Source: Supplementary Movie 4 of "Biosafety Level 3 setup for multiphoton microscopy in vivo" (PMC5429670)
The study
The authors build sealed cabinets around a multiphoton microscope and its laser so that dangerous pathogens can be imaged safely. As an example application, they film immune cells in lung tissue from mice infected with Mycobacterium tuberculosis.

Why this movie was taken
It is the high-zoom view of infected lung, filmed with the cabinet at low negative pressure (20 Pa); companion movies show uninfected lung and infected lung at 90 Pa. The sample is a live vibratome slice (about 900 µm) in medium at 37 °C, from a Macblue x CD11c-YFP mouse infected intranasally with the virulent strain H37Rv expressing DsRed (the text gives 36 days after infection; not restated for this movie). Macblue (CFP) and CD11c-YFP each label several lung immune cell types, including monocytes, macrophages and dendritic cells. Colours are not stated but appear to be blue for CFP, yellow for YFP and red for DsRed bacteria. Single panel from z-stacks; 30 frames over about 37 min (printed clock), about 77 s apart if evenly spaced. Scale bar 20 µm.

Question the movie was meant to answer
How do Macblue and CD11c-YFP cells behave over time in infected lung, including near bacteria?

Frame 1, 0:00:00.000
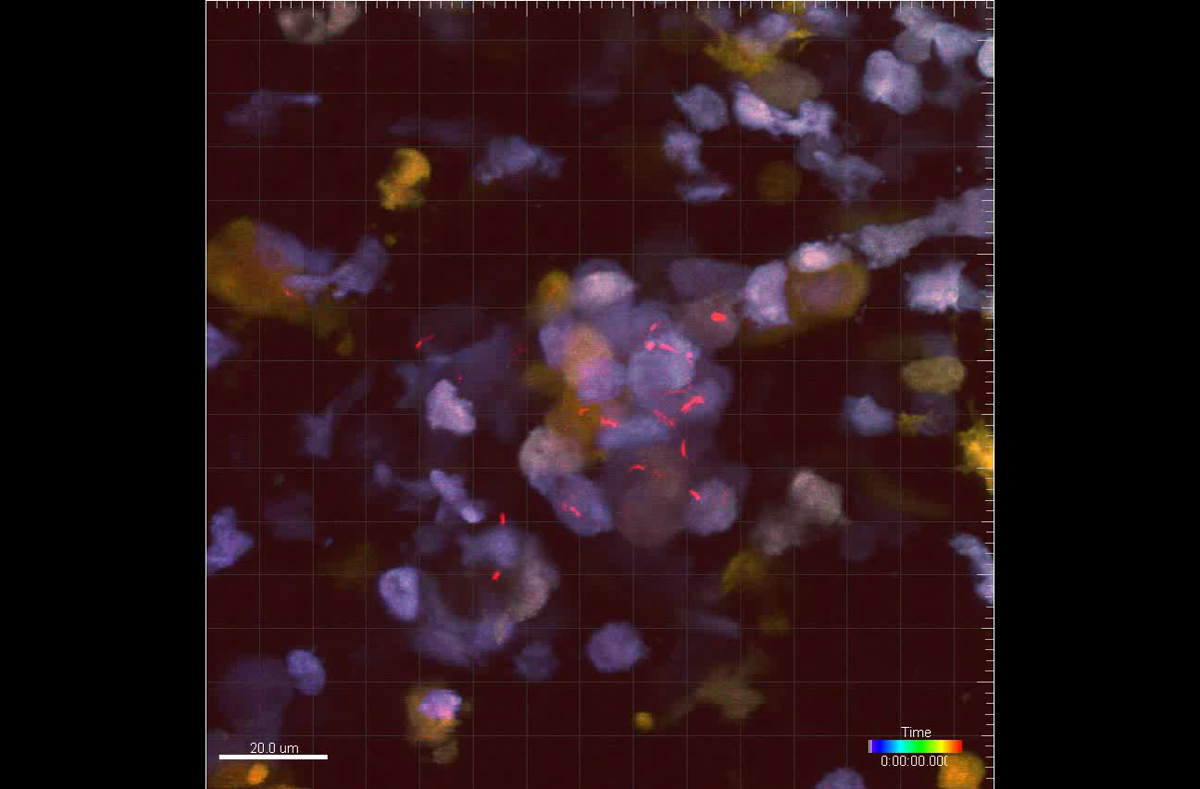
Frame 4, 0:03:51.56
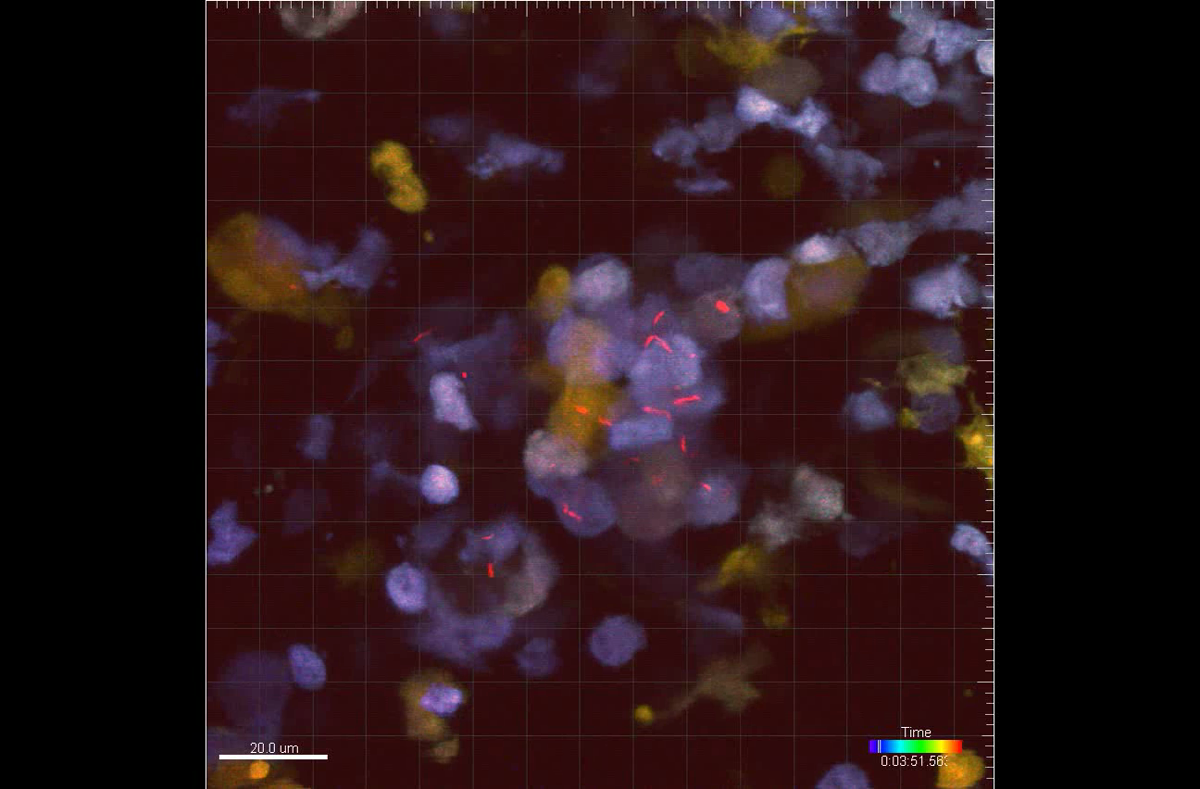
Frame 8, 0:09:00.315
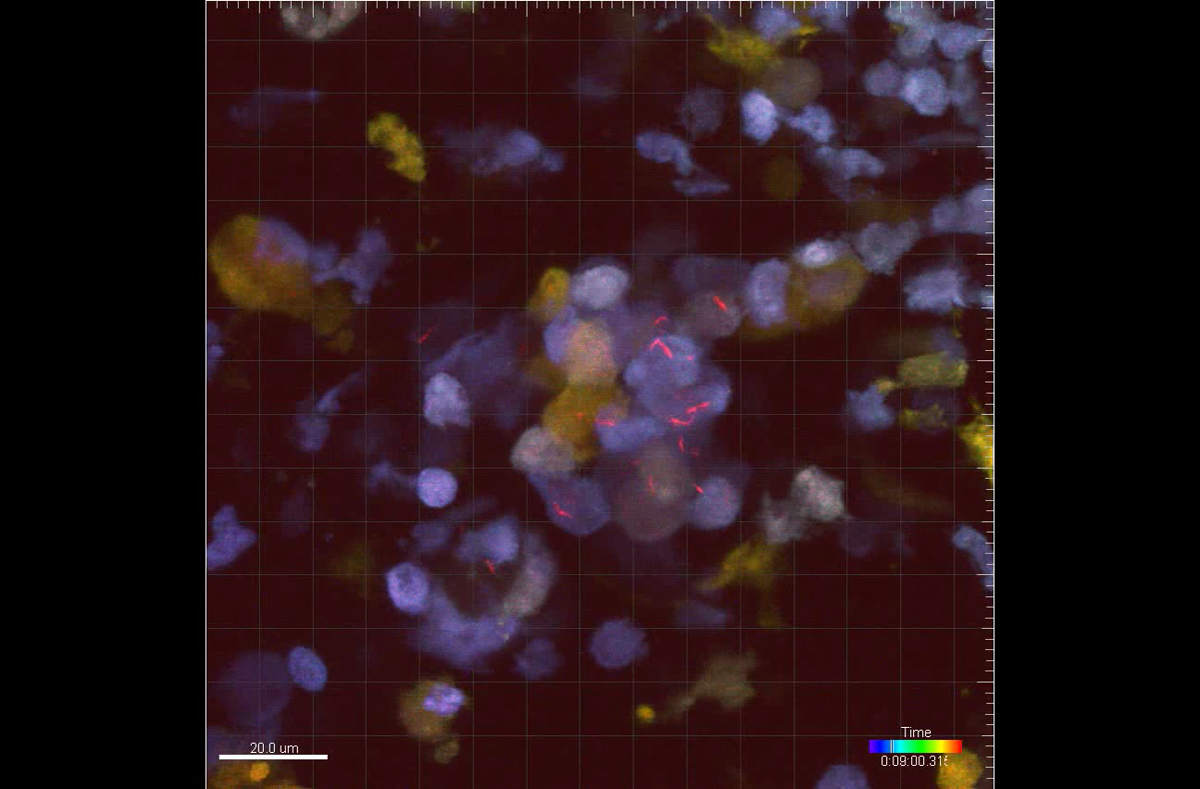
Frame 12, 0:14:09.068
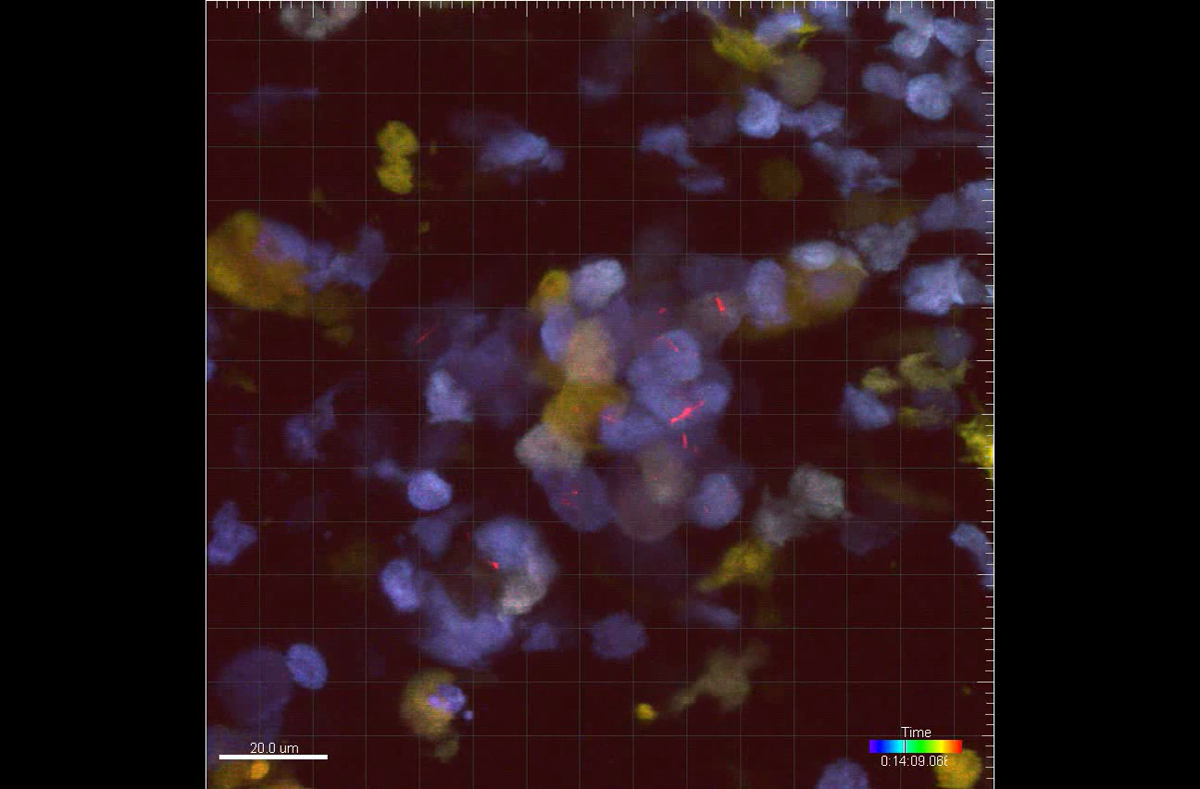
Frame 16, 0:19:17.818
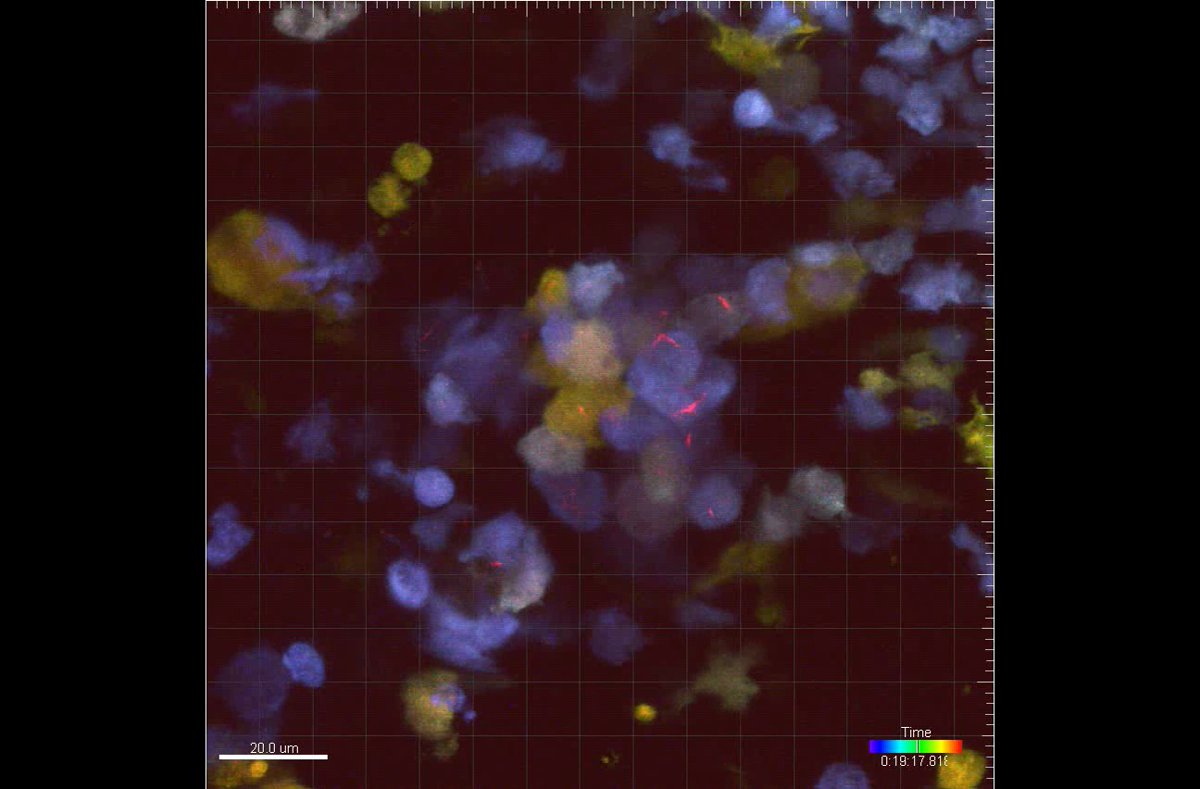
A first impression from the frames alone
Two-phase CFP loss in an infected phagocyte: slow dimming, then abrupt disappearance, with DsRed left behind. Frames: the cell dims gradually while keeping its outline, and its sharp rods blur into weak specks. It still fills its outline at frame 17, is mostly gone at 18 and absent at 19, and never returns. Touching cells remain visible and a weak DsRed trace stays in place. Knowledge: virulent M. tuberculosis can cause lytic host death, and membrane rupture releases soluble reporter quickly. Inference: progressive permeability ending in rupture, which would be a direct view of bacilli losing their host in lung tissue. A depth change or slicing injury could look the same, and the neighbours reshape in the same minutes.

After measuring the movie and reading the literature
Infected lung cell empties; red bacterial signal stays
In a lung slice, one of seven cells seen with tuberculosis bacteria slowly dimmed and then lost all its dye in about two and a half minutes while red bacterial signal stayed nearby, but one of twenty cells in uninfected lung was lost in the same way, so infection cannot be named as the cause.

What could not be tested comes first. There is no death dye, no raw z-stack and no mutant strain, so membrane rupture and its cause are inferences. The comparison that could be made went against a bacterial cause: 1 of 7 rod-associated cells in this movie was lost abruptly, 0 of 19 cells without clear rods, and 1 of 20 in uninfected lung. Those numbers do not differ.

The observation itself is sound. One CFP-labelled phagocyte at the lower edge of the aggregate, carrying DsRed rods, holds an outline near 125 µm² for 17 frames while its total blue signal falls by 44%. Its brightness then drops from 66 to 37 to 19 in two 77-second steps and never recovers. It is the largest lasting loss in the movie; the other hits are cells moving away or one fading gradually. Cells touching it stay.

Emptying in place is the best reading. A cell leaving the 67 µm stack would need about 5-10 µm/min, at or above the fastest tracks in the paper, and its outline should shrink. Red signal, nearly absent at frames 18-20, is bright again at frame 27 within about 1 µm of its earlier place. Two points weaken this. The rods blur before the cell goes, which a depth shift would also give. And red this bright is common near the aggregate, though not outside it, so a neighbour's bacillus may have replaced the original ones.

The naive movie shows that such a loss needs no bacterium. A star-shaped CFP cell dims, keeps its shape, then loses its signal over frames 22-25 and leaves three fixed fragments. Two cells vanish in place in the 90 Pa infected movie too, without a counted denominator. Slow dimming alone is commoner and ends in no rupture in 19 other naive objects, so the first phase is not evidence of a leak. Slices were thick and not oxygenated; slice stress or light damage is plausible but equally untested.

The paper's text, Fig. 3 and the supplement pages that I read measure speed and path shape and report no cell loss. The nearest study opened, in cultured human macrophages, documents death with membrane failure and bacteria remaining, proved with a dye. What is left as new is a single tissue example of a known kind, useful mainly as a warning that cells can be lost mid-movie in both infected and naive slices.

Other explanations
1. Cell left the imaged depth (about 15%). Against: 67 µm stack; a cell about 12.6 µm wide would need roughly 5-10 µm/min, mean reported 0.92 and fastest tracks near 5; outline does not shrink. For: depth unknown; rods blur first. Decisive test (z-stack) not available.
2. Sideways movement or engulfment (about 3%). No matching blue gain at the site; true movers are plainly seen.
3. Bleaching or display (about 2% for the step; open for the slow phase). Cell (470,632) rises 83 to 196 while (615,645) fades 112 to 41 without a step.
4. Cause of lysis: slice injury, poor oxygen or photodamage rather than infection. Favoured only because a naive cell does it (1 of 20); none of the three was tested.

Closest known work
Nearest: PMC5319838 (opened): time-lapse of M. tuberculosis in human macrophages in culture; death typically with immediate loss of membrane integrity (DRAQ7), bacteria persist in the remains. Same: host lost, bacterial signal stays. Differs: culture, dye-proved, quantified. Left as new here: one uncontrolled example in mouse lung tissue.
PMC7210277 (opened): H37Rv pyroptosis in THP-1 cells and primary human cells, live imaging, ESX-1 dependence; pyroptosis and necrosis mainly in infected cells. Mechanism shown; not tissue.
PMC13275888 (opened): DRAQ7+ macrophages in zebrafish with M. marinum or M. avium; counts, other species.
PMC6838147 (opened): lung-slice cell death differs at 20 and 80% oxygen over 48-96 h (80% is worse). It does not test low oxygen or an imaging hour, so it only shows that slices lose cells.
Searches gave no direct match; open-access titles and abstracts only.

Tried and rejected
Ghost spreading at f18 as proof of release: a neighbour's process enters there. Swelling before rupture: area flat. First segmentation merged the dual-labelled cell; redone. Slow dimming as a leak signature: not specific. Infected against uninfected loss rate: computed, no difference. Red persistence against random windows: strong outside the aggregate (f27-level peak in 0 of 316), weak near it (12 of 62 windows reach that peak, derived). The 0.24 drop of f12 in a check is a tracker jump: the cell is visible at f3-14. Gains other than (419,527) were not viewed. Round DsRed-filled cell in the 90 Pa movie: exposure unstable, not used.

